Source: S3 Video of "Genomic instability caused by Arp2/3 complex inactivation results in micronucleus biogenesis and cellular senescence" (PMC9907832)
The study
The authors use cultured mouse tail fibroblasts that lack p16Ink4a/Arf and carry a floxed Arpc2 gene. 4-hydroxytamoxifen (4-OHT) switches on CreER and deletes Arpc2 (induced knockout, iKO), so cells lose the Arp2/3 complex, which nucleates branched actin. DMSO-treated cells (Flox) are the controls. They ask how this loss affects the nucleus and the cell cycle.

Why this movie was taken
It is one of a set following chromatin in live Flox and iKO cells while Arp2/3 levels are falling. This one is an iKO cell (Fig 5A, third row). Cells were transfected with histone H2B-GFP, which labels chromatin, shown here in grey; nothing else is labelled. Single panel, widefield epifluorescence, 20x objective, 35°C chamber. Images were taken every 12 min, 1-2 days after 4-OHT was added; the file has 14 frames. No clock or scale bar is visible in the frames supplied, so the exact start time and scale are not known.

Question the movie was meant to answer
How does the chromatin of a cell losing the Arp2/3 complex change in shape, position and distribution over time?

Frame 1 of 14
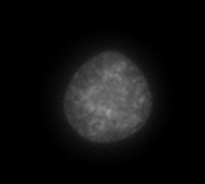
The fibroblast is in interphase, with its chromatin held in one intact nucleus: H2B-GFP, built into nucleosomes, fills a rounded, slightly tapered body with a smooth border, and no separate chromatin fragment lies outside it. Inside, the chromatin is mottled rather than condensed into chromosomes. Denser patches and a few brighter foci, probably heterochromatin including the pericentromeric clusters typical of mouse cells, sit among paler areas that may be nucleoli or open chromatin, though widefield blur mixes depths. An early approach to mitosis cannot be excluded from one frame.

Normally, lamins and chromatin stiffen such a nucleus, while actin, microtubules and the LINC complexes spanning its envelope position and deform it. At division the envelope breaks down, the spindle separates the chromosomes and new envelopes enclose each set. Arp2/3 builds branched actin networks, and in other systems nuclear Arp2/3 has also been tied to DNA-break repair and chromatin movement.

Here Arpc2 has been deleted and the remaining complex is presumably running down, while loss of p16Ink4a/Arf weakens the arrest that might otherwise stop damaged cells cycling. The test is whether this nucleus keeps its shape and, if the cell divides, partitions its chromatin cleanly. Actin, envelope and DNA damage are unlabelled, so they can only be inferred.

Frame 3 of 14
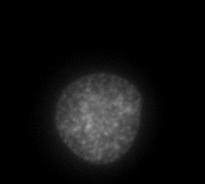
The nucleus appears to have turned within the cell while its chromatin became more finely clumped, mostly over the second 12-min step. The tapered end and brighter H2B-GFP patches swing clockwise together, roughly 50-60°, so the pattern is probably turning as a unit rather than each domain rearranging separately. In fibroblasts, dynein pulling along microtubules and actin forces passed through LINC complexes can rotate a nucleus, so either could still act here without full Arp2/3 activity. The nucleus also shifts position, but with no cell outline, migration or stage drift could contribute.

The broad mottling breaks into smaller, sharper clumps throughout the nucleus. This could be chromatin beginning to condense toward prophase, making the mitotic entry left open earlier more plausible, although a focus change could sharpen texture too. The border remains continuous, with no separate chromatin fragment outside it, so neither envelope breakdown nor chromosome separation is evident yet.

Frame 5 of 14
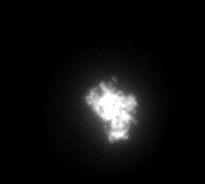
The cell has entered mitosis, and the early condensation suspected before now looks real rather than a change of focus. In the first 12 min the chromatin resolves into short, thread-like segments throughout a still smooth, round nucleus, as in prophase, when condensins compact the chromosomes inside an intact envelope. The nucleus meanwhile turns about another 30° in the same direction, so whatever rotates it still acts in prophase. In the next 12 min its border disappears and the chromosomes draw into a ragged mass covering roughly a third of the former nuclear area, with knobby arms projecting. Total H2B-GFP barely changes while the mass brightens, so the same histone has been crowded together.

This looks like prometaphase: the envelope has probably broken down and spindle microtubules are gathering the chromosomes. The protruding arms and preceding threads argue against apoptotic shrinkage. Falling Arp2/3 has therefore not blocked mitotic entry here. No flat metaphase plate has formed, and a faint piece lies at the mass's edge, possibly an uncongressed chromosome; both can be normal at this stage, so neither yet indicates a segregation defect.

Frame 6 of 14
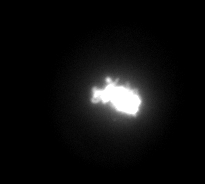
The chromosomes are congressing: over 12 min the spindle has gathered the sprawling prometaphase mass into a compact, oblong band covering roughly three-quarters of its former area. The large lobe that hung off one side is gone, and H2B-GFP now saturates the body of the band, as expected when chromosomes pack together, although saturation hides any gaps inside it. Kinetochore attachment to microtubules, with help from chromokinesins pushing on the arms, is the probable driver. The spindle is evidently able to pull most chromosomes together despite falling Arp2/3.

Alignment is incomplete. One end narrows into a knobby cluster, and a few arms or whole chromosomes stick out from one flank, perhaps including the faint piece seen earlier. A still fainter speck, barely above the glow, may lie just off the opposite flank. This fits late prometaphase, when unattached kinetochores normally keep the spindle checkpoint active and hold off anaphase. The stragglers may simply be late, or may be poorly attached or damaged; only their behaviour at anaphase can tell. No sister separation is visible yet.

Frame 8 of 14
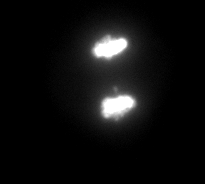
The cell has satisfied its spindle checkpoint and split its sister chromatids. In the first 12 min the knobby cluster and protruding arms join a single compact plate, so the earlier stragglers were probably just late to congress, though saturated H2B-GFP could hide some. In the next 12 min the plate becomes two roughly parallel masses of similar size, whose centres lie slightly farther apart than the plate was long. Separase has presumably cut cohesin, kinetochore microtubules have shortened and the spindle has elongated, placing the cell in late anaphase or early telophase. Falling Arp2/3 has not stopped this machinery.

Segregation is not perfectly clean, however. A small, faint piece of chromatin trails from one daughter mass into the midzone, nearer that daughter than the midline, with no continuous bridge visible to the other. It could be a lagging chromosome, a trailing arm, or a broken fragment lacking a centromere, which the spindle cannot pull. Unless the daughter nucleus takes it in, it could form a micronucleus. Cytokinesis cannot be judged without a cell outline.

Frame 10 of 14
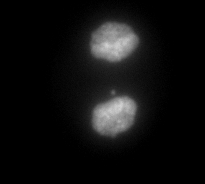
Both daughters are rebuilding interphase nuclei as mitotic exit proceeds. Over 24 min each chromatin mass swells steadily to about twice its area, its knobby edge becomes a mostly smooth, rounded border, and H2B-GFP falls from saturation to a mottled texture. The same histone is probably spread through looser chromatin as CDK1 substrates are dephosphorylated, condensins release, and a new envelope imports protein; flattening of respreading cells could add to this. Decondensation is uneven: in both nuclei the half facing the sister is nearly 20% brighter than the half facing the pole, though local thickness could contribute.

The trailing piece was not taken in. It stays near its position in the midzone, cannot be resolved from its daughter's edge after the first 12 min, then appears as a small round dot beside that nucleus with a visible gap and no resolved link. This weakens the trailing-arm explanation and favours a lagging chromosome or, given its small size and faint signal, perhaps an acentric fragment. It is probably a micronucleus, although its envelope is unlabelled. The same daughter also keeps a low nub on its pole-facing border, continuous with the nucleus, perhaps a chromosome arm not yet drawn in. One cell cannot show that Arp2/3 loss caused it.

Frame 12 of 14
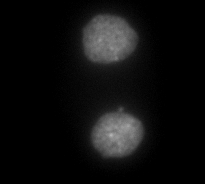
Both daughters are settling into early G1 nuclei. Over 24 min the clean daughter grows by about 44% in area and the one beside the stray chromatin by about 31%. Their H2B-GFP dims while the total per nucleus stays within about 2%, so the same histone is spreading through a larger, flatter nucleus; nuclear import and respreading of the cells are the likely drivers. The excess brightness facing the sister fades step by step, more slowly in the daughter beside the stray piece, and is small by the end, so that side probably just decondensed later. Discrete foci now stand out, perhaps pericentromeric heterochromatin regrouping into chromocentres.

The nuclei also move apart, mainly through one daughter and faster in the second step, consistent with post-mitotic spreading or migration. That nucleus turns roughly 25° clockwise and its pole-facing nub swings with it, so the nub is probably part of the nucleus. The stray chromatin travels with the same nucleus, so it was probably inherited by that daughter. It now abuts the nuclear border as a faint knob; nuclear growth could have closed the gap, and widefield blur cannot distinguish contact from a tether or fusion. It persists as a separate bump, so a micronucleus remains the best reading, and the main nucleus has not visibly absorbed it.

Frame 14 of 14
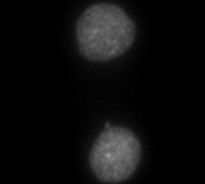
The daughters continue into early G1, and the stray chromatin persists outside its nucleus to the end of the movie. The clean nucleus grows by roughly another quarter and its sister by about a fifth while H2B-GFP dims, as expected from continued nuclear import and flattening; each nucleus keeps its total signal within about 2%, so bleaching contributes little. They keep moving apart, at first mainly through the daughter carrying the fragment and then through both, probably as the cells spread or migrate.

The small chromatin body travels with that daughter on its sister-facing side, but shifts about 20° around the nuclear border. Halfway through, a dim gap reappears beneath it and remains to the end, while the nucleus's own foci barely rotate. This favours a separate micronucleus over a fused bleb, though a thin tether is not excluded.

This Arp2/3-depleting cell therefore completes chromosome separation but leaves a small piece behind. Elsewhere, micronuclei are prone to rupture, which allows but does not guarantee cGAS recruitment (PMC9894866); none of that is visible here, and causation requires comparison of many iKO and Flox cells.

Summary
A dividing fibroblast compacts its chromatin, breaks down its nuclear envelope, lets spindle microtubules align and separate the sister chromatids, then encloses each set in a new nucleus. Counting from the first frame, this Arp2/3-depleting cell starts in interphase with one smooth nucleus. The nucleus turns and its H2B-GFP texture sharpens by 24 min; prophase threads appear at 36 min. By 48 min the chromosomes form a prometaphase mass without a nuclear border. They congress into a compact plate by 72 min, and two similar sister masses have separated by 84 min. Envelope breakdown to anaphase therefore took about 24-48 min, with no sign of prolonged checkpoint arrest; two Flox cells of the set take one to four frame intervals. A small chromatin piece trails into the midzone. Both daughters decondense and round up by 108 min, then enlarge and move apart in early G1 while each keeps its total H2B-GFP. The piece becomes a dot beside one nucleus and persists to 156 min, probably as a micronucleus. Envelope, spindle and actin behaviour are inferred.

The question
In this cell, chromatin passes from one rounded nucleus through condensation and alignment to two nearly smooth daughter nuclei that separate. Its distribution is nearly, but not completely, clean: one small piece stays outside. Frames 4-8 show condensation through separation, frame 8 the trailing piece, and frames 10-14 its persistence. The movie clearly answers what this cell's chromatin did, but only partly answers how Arp2/3 loss changes chromatin. It suggests that a micronucleus can arise from faulty segregation at mitosis, as known elsewhere for lagging chromatids (PMC2851613), rather than by budding from an interphase nucleus. In companion movies, neither of two Flox divisions leaves a comparable dot, although they end sooner after anaphase; a second iKO division (S4) leaves one beside a daughter, and two further iKO cells (S5, S6) re-form a single nucleus without separating two daughter sets. This fits a mitotic defect, but a few selected cells, with unmeasured residual Arp2/3, cannot establish cause or frequency.

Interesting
1. The fragment may predate anaphase. A similarly faint piece lies at the chromosome mass's edge at 48 min, before the midzone piece at 84 min. This could be a broken, acentric fragment formed before mitosis; low confidence, because the plate hides its path. Test: image every minute with a centromere marker and 53BP1, then stain the same cell for γH2AX and CREST.

2. Decondensation is polarised. At 108 min both daughters are nearly 20% brighter on the sister-facing side; this fades gradually and is mostly gone by 132 min. The two Flox divisions show no consistent bias of this kind, though their images are coarser. A midzone Aurora B gradient, proposed elsewhere to delay decondensation (PMC6706241), could explain it. The pattern is fairly certain; the mechanism is a guess, and nuclear thickness could mimic it. Test: confocal stacks in Flox and iKO cells with Aurora B inhibited at anaphase.

3. The nucleus turns about 55° between 12 and 24 min and about 30° more by 36 min, as prophase threads form. The two Flox nuclei turn only about 20° or less per interval before breakdown. Dynein may be coupling the nucleus to separating centrosomes, or the whole cell may turn as it rounds; high confidence in the rotation, low in the cause. Test: label centrosomes and the cell edge, and disrupt dynein or LINC complexes.

